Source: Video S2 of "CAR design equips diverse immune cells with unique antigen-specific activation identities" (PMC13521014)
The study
Human cord blood CD34+ stem and progenitor cells are given one of three anti-CD19 CARs by lentivirus (GFP reporter) and transplanted into NOG-w41 mice. Human immune cells recovered from the spleen are then compared.

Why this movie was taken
To look at sorted GFP+ effector cells carrying the 4-1BB/ζ CAR (NK cells if Video S2; T cells in S1, myeloid cells in S3) in co-culture with A549 tumour cells expressing CD19 and mKate, at a 1:1 effector to target ratio. Single field, greyscale quantitative phase imaging (Livecyte, 10×), with no fluorescence colour in the frames shown. The authors told effector and target cells apart by morphology. One image every 15 min for 48 h; printed clock in hours:minutes:seconds. Scale bar 200 µm.

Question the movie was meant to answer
How do the cells in the co-culture move, change and behave towards one another over the 48 h?

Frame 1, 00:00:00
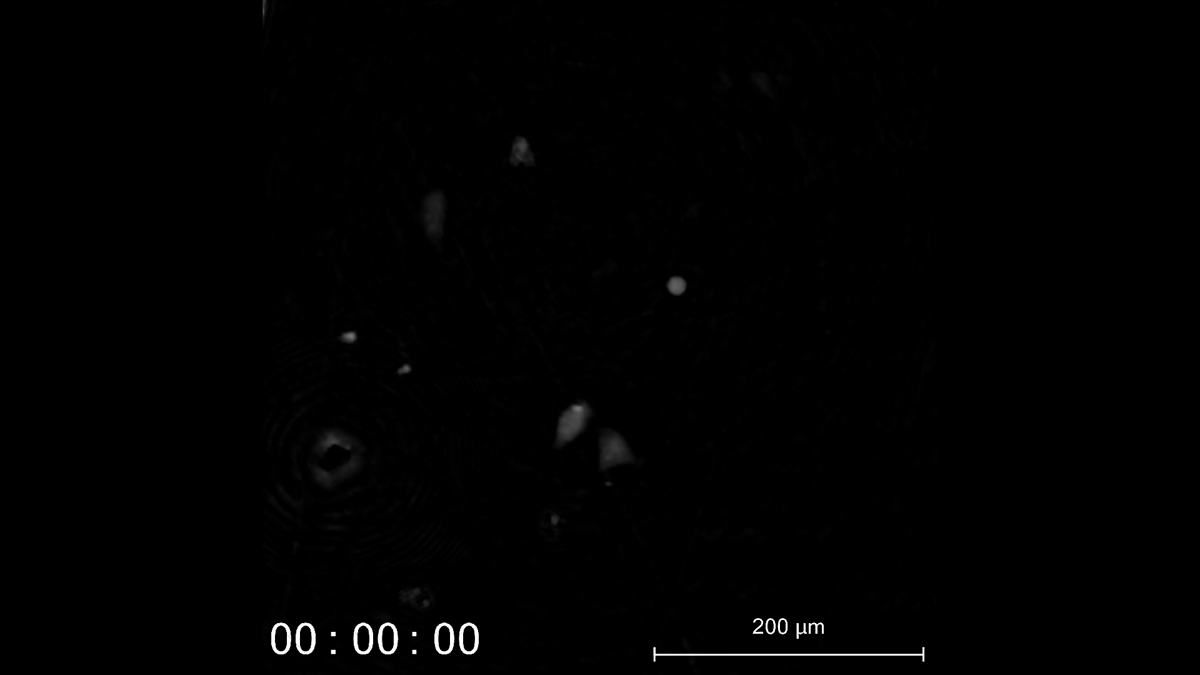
This co-culture pairs adherent A549 lung carcinoma cells, engineered to display CD19, with human immune cells whose anti-CD19 CAR carries 4-1BB and ζ signalling domains. In other work, CAR binding to CD19 clusters the receptors, and ζ-chain phosphorylation drives adhesion and effector functions, while 4-1BB supports persistence. NK or T cells would then kill mainly with perforin and granzymes; myeloid cells may also engulf targets. The movie tests whether effectors find, hold and damage targets, and whether surviving tumour cells keep spreading and dividing. Phase brightness reports optical thickness, roughly dry mass, so flat cells look dim and rounded or condensed cells bright.

The culture starts sparse, with most cells too far apart to touch. Several probable A549 cells are already attached and spread, tapering or triangular and about 30–45 µm long; two lie close together. A smooth round cell about 14 µm across is either an effector or a tumour cell that has not spread or has rounded up. Compact bodies of about 10 µm could be effectors or debris, and a few granular, irregular ones may be damaged cells. One spindle-shaped cell has a dense spot at its tip, perhaps an early effector contact, but a single unlabelled frame cannot establish contact or killing.

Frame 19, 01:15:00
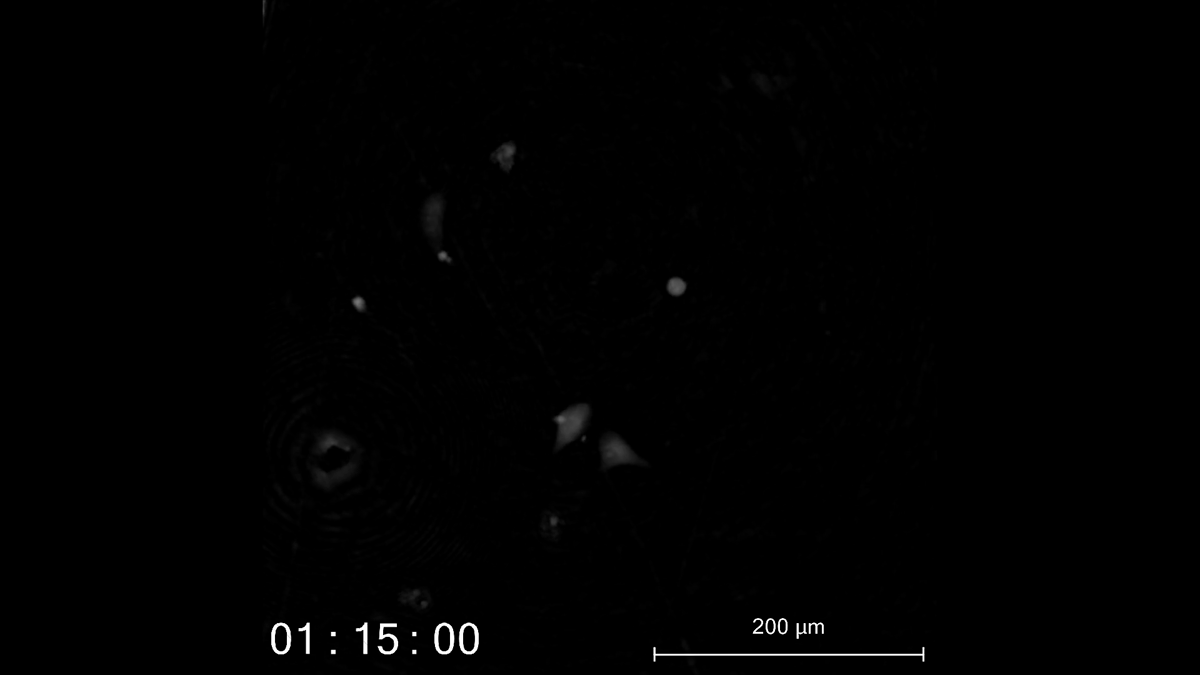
The small effectors are actively searching, and one has reached a tumour cell. This supports reading the compact bodies as living lymphoid-sized cells rather than debris. One crawled about 25 µm per 15 min for 45 min toward a spread A549 cell, then slowed to about 10 µm per interval as it neared the cell's tapered end, where it now touches or nearly touches. Its denser body leads and a small lobe trails, like the uropod of an amoeboid leukocyte. Slowing could reflect adhesion or early CAR–CD19 engagement; chance encounter is also possible. Its neighbour moved early, then stopped without any target.

The dense spot on the spindle-shaped A549 cell travelled from its tip to its side and now bulges from the edge, which fits an effector crawling over or under it. Neither contacted target has rounded or blebbed, and the neighbouring A549 cell extended a protrusion. The upper granular cell changed shape and shifted, so it may be alive rather than damaged. The round cell stayed put.

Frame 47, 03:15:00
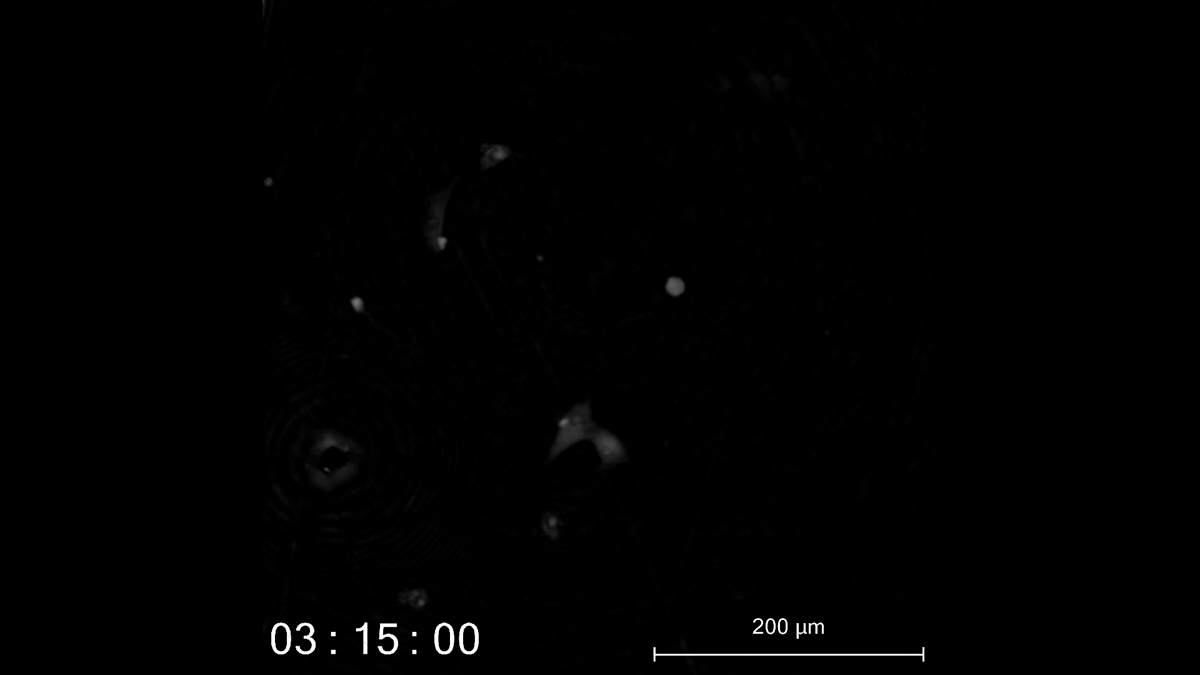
The effector has turned its approach into a lasting attachment, staying at the tapered end of the spread A549 cell for two hours and shifting about 10 µm to overlap that end. A searching cell would normally have moved on, so adhesion, possibly strengthened by CAR–CD19 binding, is likely, though phase contrast cannot show a synapse or granule release. The target has not rounded or blebbed. It has become thinner and curved and has extended a fine process from its far end, so it is still remodelling its cytoskeleton. This could be ordinary migration or an early response to contact.

The paired A549 cells met by their own motility: the right-hand cell withdrew its tail by 02:15, then moved against its partner, and a broad bridge of contact now joins them. The dense spot stays with the left-hand cell, now inside its outline. It is smaller than the effectors, so my earlier reading of a crawling effector is less secure; an internal structure or attached fragment is possible. The other effector remains parked.

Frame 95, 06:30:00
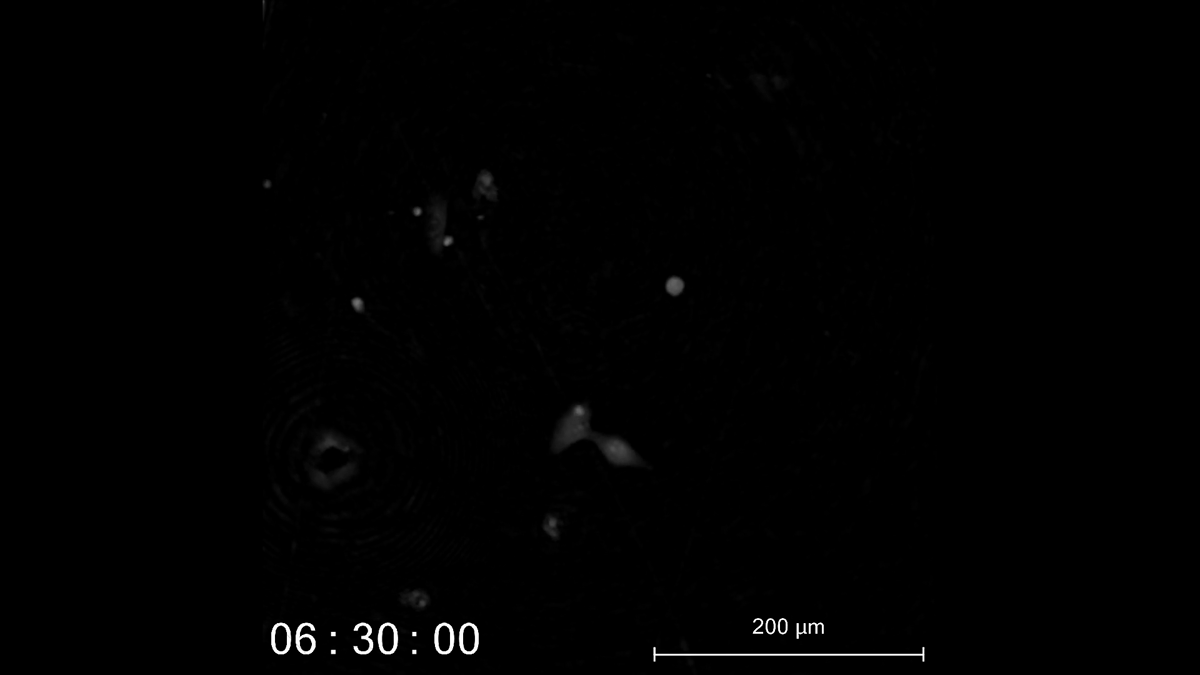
A second small effector has been drawn into the area around the upper A549 cell. It entered the field by 03:45, covered nearly 60 µm in the next half hour, then slowed over the following hour and has lingered close to the flank since 05:15, nearly touching at 06:30. A slowdown near a target again fits adhesion or sensing, though chance remains possible. The first effector has now stayed about five hours and become rounder. Its target has withdrawn its upper process and become blunter, yet remains flat without blebbing, so any hit has not triggered visible death.

In the A549 pair, the right-hand cell pulled in its tail and thickened at 05:15, then re-elongated by 06:00 without dividing, so this looks like a motility cycle rather than mitosis or apoptosis. The bridge has narrowed. The dense spot moved about 15 µm to the partner's upper tip and is close to the newcomer's size, which revives an attached effector as an explanation. The upper granular cell crept over 20 µm while reshaping, supporting viability.

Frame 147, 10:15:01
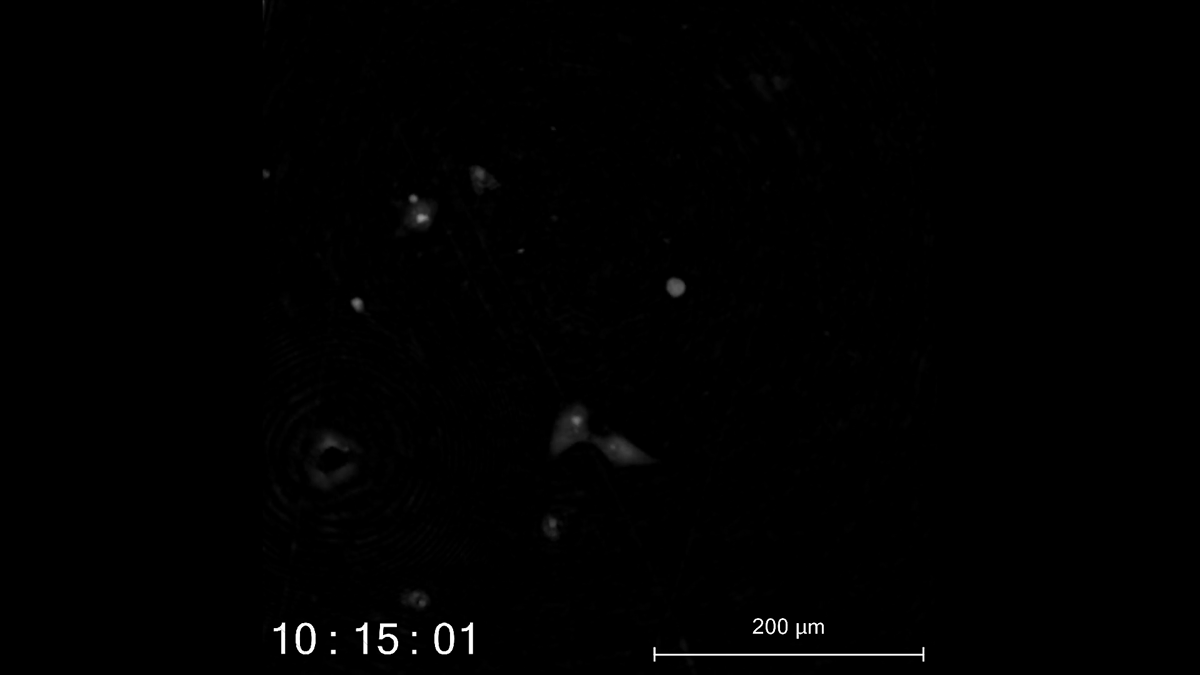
Two effectors now hold the same A549 cell, and the target has lost much of its spread shape. The second effector went from nearly touching to overlapping the target's margin by 07:45. Over the same half hour the target, still about 45 µm long at 07:15, shortened to a compact polygon of roughly 30 µm with an effector at each end. Such fast shortening points to actomyosin contraction with loss of adhesions, perhaps provoked by CAR-directed hits, though tail retraction in ordinary migration can look the same. The target put out a short tail by 09:30, so it was probably alive then. By 10:15 it is more compact and slightly denser, without obvious blebs. The first effector has shifted from the edge over the target's body and become irregular, suggesting wider contact.

The A549 pair stays spread and linked by a thin bridge. Its dense spot moved along the left cell's edge, then back inside its outline, without visible damage. The parked effector still has not moved, so it may be quiescent or dead.

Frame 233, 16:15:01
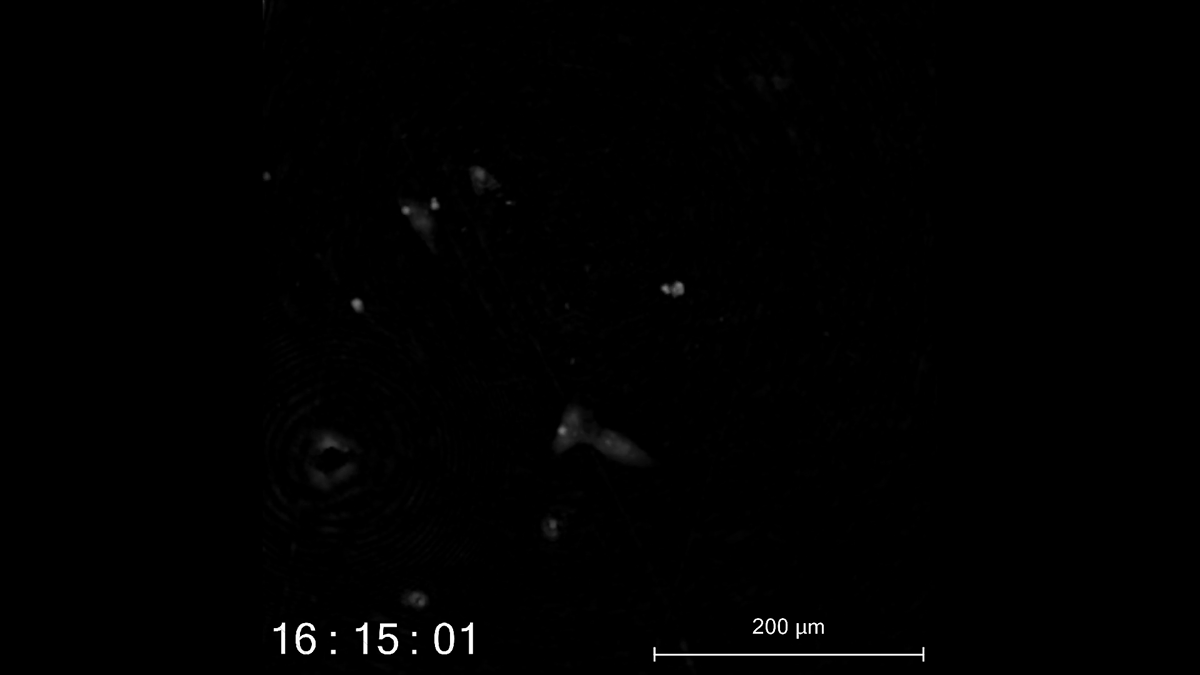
The round, unspread cell now looks to be dying, although no effector visibly touches it. It was smooth at 10:15, put out several lobes by 11:00, partly rounded up again by 12:15, and broke up into dense lobes from 13:00 onward. Lobes that come and go over hours fit actomyosin-driven blebbing, probably apoptosis. If it is an A549 cell that never attached, loss of anchorage could explain this; an earlier CAR hit or a dying effector is also possible.

The target held by two effectors has survived so far. The irregular effector moved off its body to the upper edge, separated by 14:15, then returned close to the margin, while the rounder one stayed attached. The target went from a compact oval to a thin cell about 40 µm long with a new tail, so its earlier contraction was reversible, weakening my lethal-hit reading.

The A549 pair stays spread and undivided, its dense spot wandering only within the left cell.

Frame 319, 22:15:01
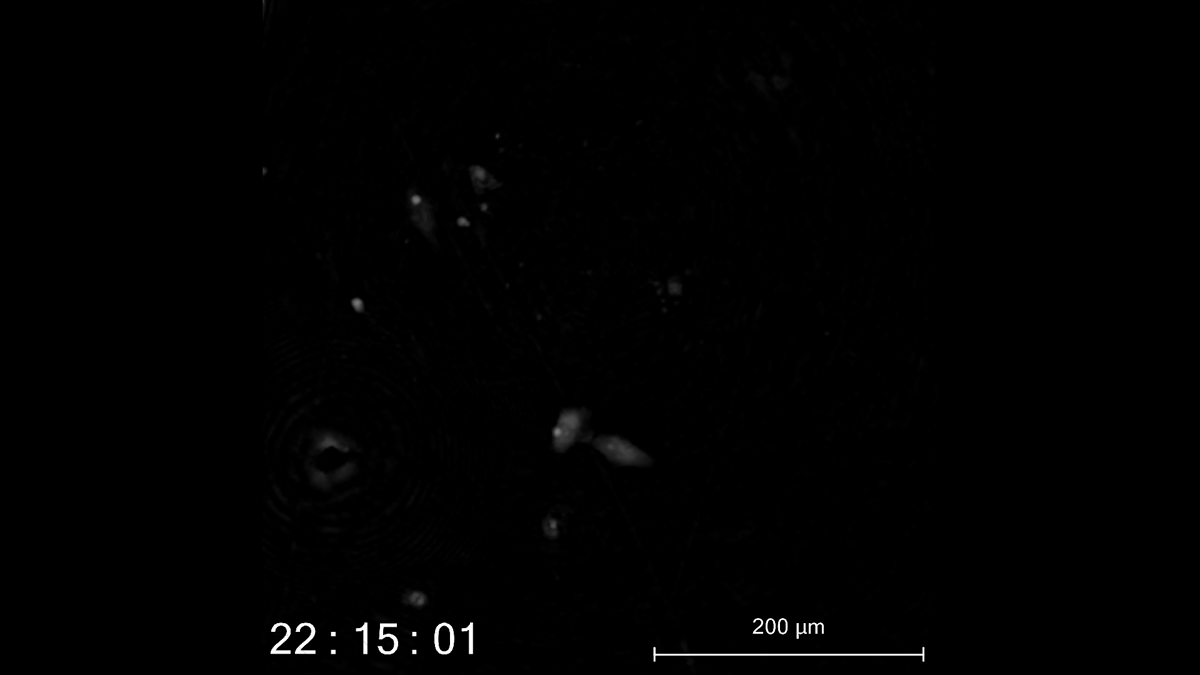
The round unspread cell has completed its death, most likely as apoptosis ending in secondary necrosis. It kept blebbing until 21:45 while its phase signal slipped by about a quarter. Over the next 30 min it lost two thirds of what remained, leaving a faint remnant among small fragments. Such abrupt loss fits membrane rupture and leakage of cytosol, and blebbing of a dense cell followed by rupture is one route to death seen by phase imaging in other cells (PMC6994697); what triggered it is still unknown.

The upper A549 cell has outlasted a second bout of contact. The irregular effector climbed back onto its body by 18:15, stayed beside the rounder one for nearly four hours, then left by 22:15 and now sits about 30 µm from its former position. The target is still thin and elongated, without blebs, so long contact has not been visibly lethal. A small body travelled over 200 µm from below and slowed near these cells. Its phase signal is only about half that of the rounder effector, so it may be a cell fragment rather than a third effector, and passive drift is possible.

In the A549 pair, the left cell has thickened and retracted since 20:00, narrowing the bridge. Its dense spot is back at the edge. Contraction, mitotic rounding or early injury could explain this.

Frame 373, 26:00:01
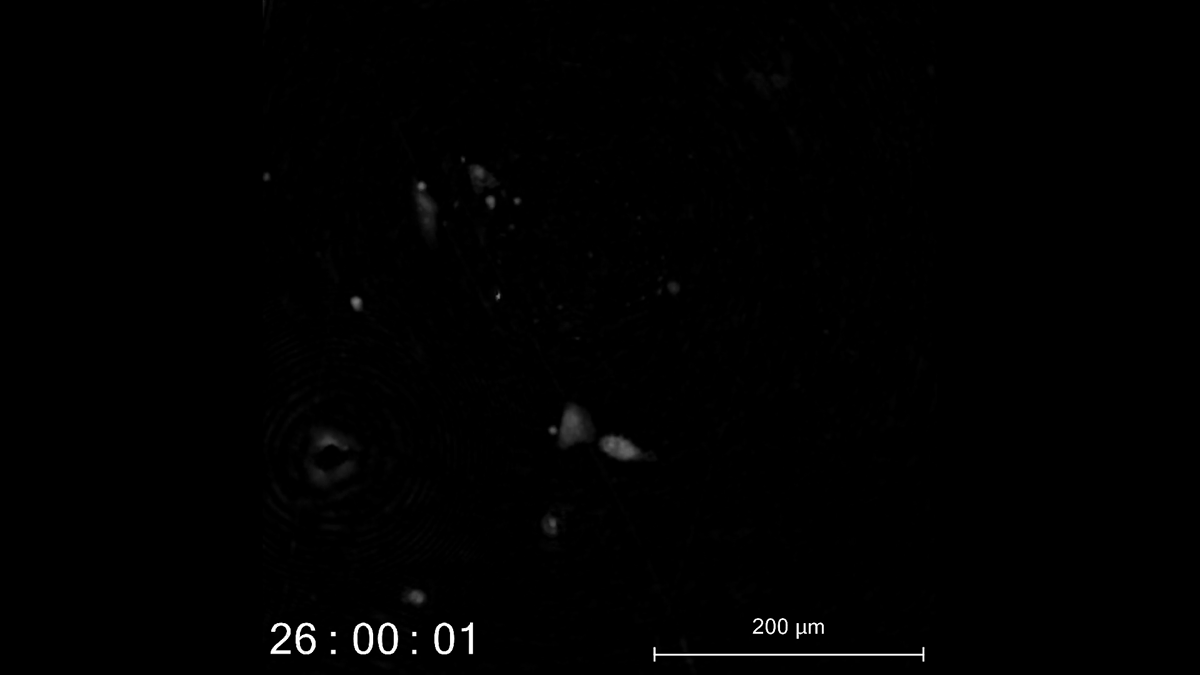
The right-hand cell of the A549 pair has abruptly contracted after hours of stable spreading, probably by actomyosin tension pulling it off its adhesions. It was still long and bridged to its partner at 25:45. By 26:00 it is shorter, denser and rough-edged, with the bridge gone and a thin tail left behind. The rough edge suggests early blebbing and apoptosis, but mitotic rounding or another motility cycle remains possible. No effector visibly touches it, so a CAR-triggered hit would have to be delayed or unseen.

The left cell has re-spread into a flat triangle, making injury or mitotic rounding a poor explanation for its earlier thickening. Its dense spot pulled clear by 23:30 and now sits just outside the margin, so it is a distinct body, not an internal structure. Seen alone, it has the same size and phase signal as the rounder effector on the upper target. A small effector that has ridden on this tumour cell since the start is therefore more likely than a fragment, though phase cannot show cell type.

The upper target remains elongated, its rounder effector now at the upper tip. The irregular effector met the small third body at 22:45, then moved toward the granular cell, so it is still motile.

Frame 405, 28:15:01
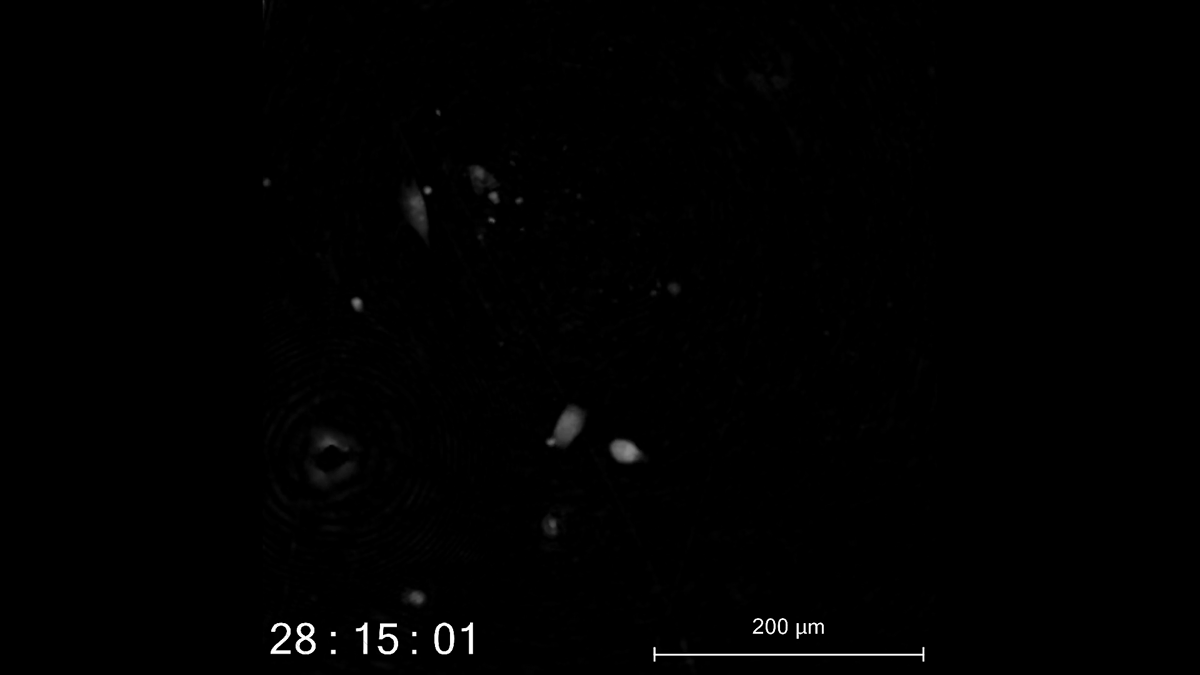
The right-hand A549 cell is cycling between contraction and spreading rather than dying, so the early apoptosis I suggested at 26:00 now looks wrong. Its edge was smooth by 26:15, and by 26:45 it had re-elongated and rejoined its partner, as a cell with intact membrane and working adhesions can. It lost the bridge again by 27:30 and was studded with short knobs until 27:45, then smoothed into a dense oval about 25 µm long, including a small tail. A second knobby bout that reverses points to cortical blebbing without death; mitotic rounding or early injury remains possible.

The left cell extended a corner toward the small body beside it by 27:15, then narrowed into an oval with the body touching its end. The tumour cell thus seems to have renewed that contact itself.

In the upper pair, the rounder effector slipped from the tip to the flank by 27:00 and now barely touches, if at all. Its target has meanwhile become a smooth spindle whose phase signal per area has risen by about a third at unchanged length, while the parked effector's stayed constant. The tumour cell is therefore growing thicker or denser, probably by drawing in thin margins. It shows no blebs after more than a day of contact, suggesting weak or sublethal engagement.

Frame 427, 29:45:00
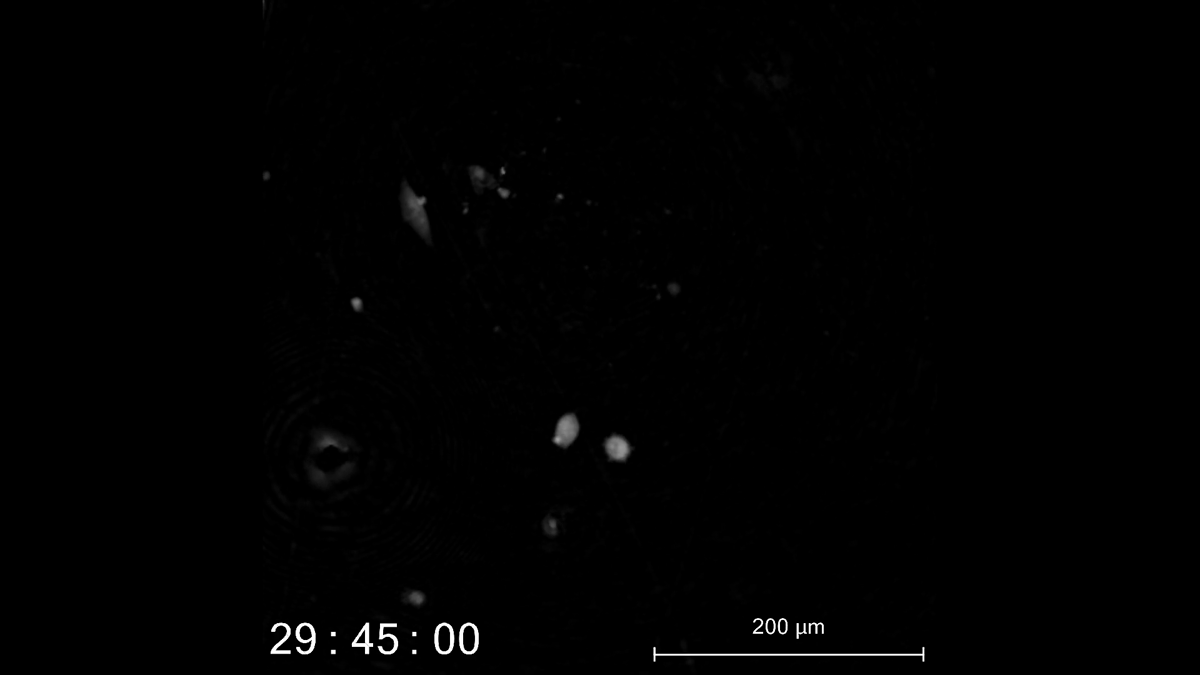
The right-hand A549 cell of the lower pair has gone from partial re-spreading to full rounding. It regained a pointed tail between 28:30 and 29:15, then pulled it in within about 30 min. It is now a dense sphere about 20 µm across, with short knobs around its edge since 29:30. Strong cortical contraction with loss of adhesions is likely. The knobs could be apoptotic blebs, or short protrusions and retraction fibres around a mitotic cell. Similar rough edges at 26:00 and 27:30 proved reversible, so this is not yet death, and no effector visibly touches it.

Its partner has also shortened to a denser oval, and the small body has overlapped its lower end since about 28:45. Contact and contraction coincide, but cause is unproven.

The upper effector has renewed its hold: it moved down the flank and by 29:15 pressed against the target, losing its round outline as if spreading on it. The target stays spread but keeps thickening, so all three tumour cells are now drawing up, including one still anchored. That favours an influence they share over a separate hit on each. The irregular effector now lies beside the granular cell.

